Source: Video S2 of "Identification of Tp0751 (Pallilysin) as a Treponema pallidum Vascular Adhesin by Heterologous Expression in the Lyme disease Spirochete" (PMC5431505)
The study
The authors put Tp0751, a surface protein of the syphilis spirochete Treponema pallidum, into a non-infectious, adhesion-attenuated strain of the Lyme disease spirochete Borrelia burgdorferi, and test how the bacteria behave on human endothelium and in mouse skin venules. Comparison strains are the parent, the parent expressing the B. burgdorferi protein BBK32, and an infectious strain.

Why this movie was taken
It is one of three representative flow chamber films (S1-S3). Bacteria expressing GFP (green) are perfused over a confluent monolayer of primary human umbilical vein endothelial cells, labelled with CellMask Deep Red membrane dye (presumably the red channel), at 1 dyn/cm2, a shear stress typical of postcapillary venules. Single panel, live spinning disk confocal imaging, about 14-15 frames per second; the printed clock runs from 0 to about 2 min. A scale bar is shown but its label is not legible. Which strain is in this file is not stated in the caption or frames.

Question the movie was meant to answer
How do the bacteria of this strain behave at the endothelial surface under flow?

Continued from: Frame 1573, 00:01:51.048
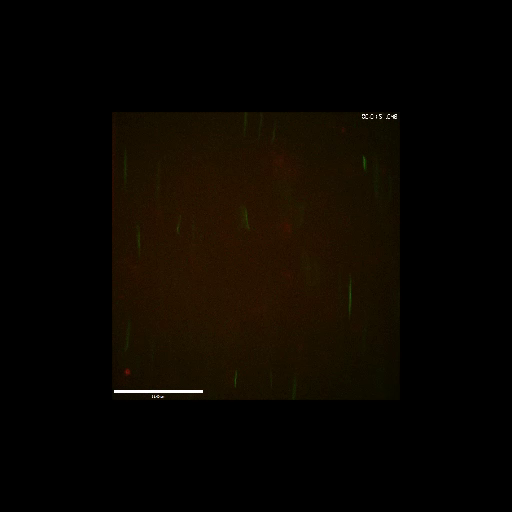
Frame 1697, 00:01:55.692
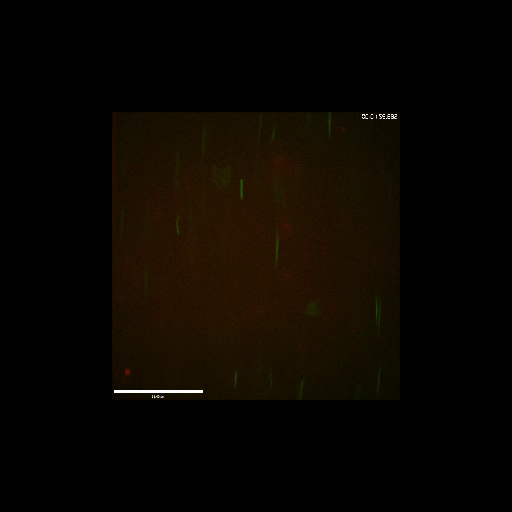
The long-held spirochetes have now resisted drag for almost two minutes, to about 119.6 s as I read the printed clock, while the endothelium still gains no visible lasting attachment. The wavy cell, its faint neighbour, both members of the upstream pair and, very faintly, the inner side cell recur at their sites. The kinked cell switches between opposite tilts and bows within about 1.4 s, without further travel, so partial tethering with rolling or flexing remains the best reading.

The fan-shaped smear was gone by about 52.5 s past the minute, so that bacterium was not lastingly caught. Elsewhere, a short, bright cell was followed about 1.5 s later by a slanted, striped smear at nearly the same place; both were gone by 54 s. A brief tether is possible, but two unrelated passing cells fit equally well.

The new blunt rod and broad smears probably record bacteria in transit, some lying across the flow. Over the film, stable attachment is rare relative to passage, and neither strain nor adhesin can be inferred.

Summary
GFP-expressing *B. burgdorferi* flowing over endothelium face two opposing forces: adhesive contacts hold them while drag pulls them away. CellMask barely resolves the endothelial cells, so no response on their side could be judged. Seven spirochetes held position from the start. Six (the kinked and wavy cells, the wavy cell's neighbour, the upstream pair and the inner side cell) stayed to the end, about 119.6 s; the outermost side cell, at the field edge, was lost from view. The held cells dimmed together at about 10 s, sharpened together from about 97.8 to 104 s, then dimmed again. Bright passing bacteria changed the opposite way, from about three per view to eight or more, back below three, then to about eight. Focus, not delivery or adhesion, therefore explains most of the apparent rise in traffic. Several or re-forming bonds could explain the persistence, though snagging remains possible. The kinked cell flexed throughout and turned its bow over repeatedly, so it was probably tethered over only part of its length. Passing cells crossed as streaks, rods or smears, some probably tumbling, and none joined the lasting attachments.

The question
Partly answered. Most bacteria in this film pass the endothelium without arrest, while a small, pre-existing group resists 1 dyn/cm² for almost two minutes. In views about 0.2 s apart, pauses of about 0.4 s or more away from the held cells are no commoner than chance overlap of passing streaks, so brief tethers, if present, are shorter or rare. The bent cell kept an even pace to the downstream edge, and the 54.6 s candidates were carried away within 0.4 s. In mouse venules, brief tethering and dragging make up nearly all interactions and stationary adhesion about 1% [PMC2542414]; the held cells here resemble the stationary class. Of the two companion films, one shows a single spirochete held for about two minutes and the other shows none clearly held. With one film each, unlabelled and possibly at different focal heights, this cannot identify strain or adhesin. The initial captures were not seen.

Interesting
1. The kinked cell repeatedly turns its bow over while held, at one stage five times within a second (about 84.6 to 85.6 s). It favours one side for most of the film. Flagella may roll or bend its free part, or drag may do so. Confidence is high for the movement, low for its cause. Compare non-motile flagellar mutants, and stop the flow.

2. Held cells may creep. Between the two sharp-focus periods, about 95 s apart, the kinked cell lies about 0.15 body length further downstream, much of it gained between about 27 and 36 s. Most of the other held cells shift roughly 0.1 body length, while one of the upstream pair retreats at its downstream end and CellMask-channel landmarks stay put. Bonds might turn over during very slow creep, but bending also moves visible ends, and the landmarks might not report the cell surface. Confidence is moderate for the shift, low for its cause. Track both cell ends with focus stabilised, at several shear stresses.

3. Attachments last, yet no lasting recruit appears. The held cells may have settled under gentler conditions, be unusually adhesive, or occupy favourable endothelial sites; for much of the film focus also lay above the surface, so a faint recruit could be missed. Confidence is moderate for the contrast, low for these explanations. Film from first perfusion at the surface itself, count captures per passing near-wall bacterium, and map sites against fibronectin and junction markers.

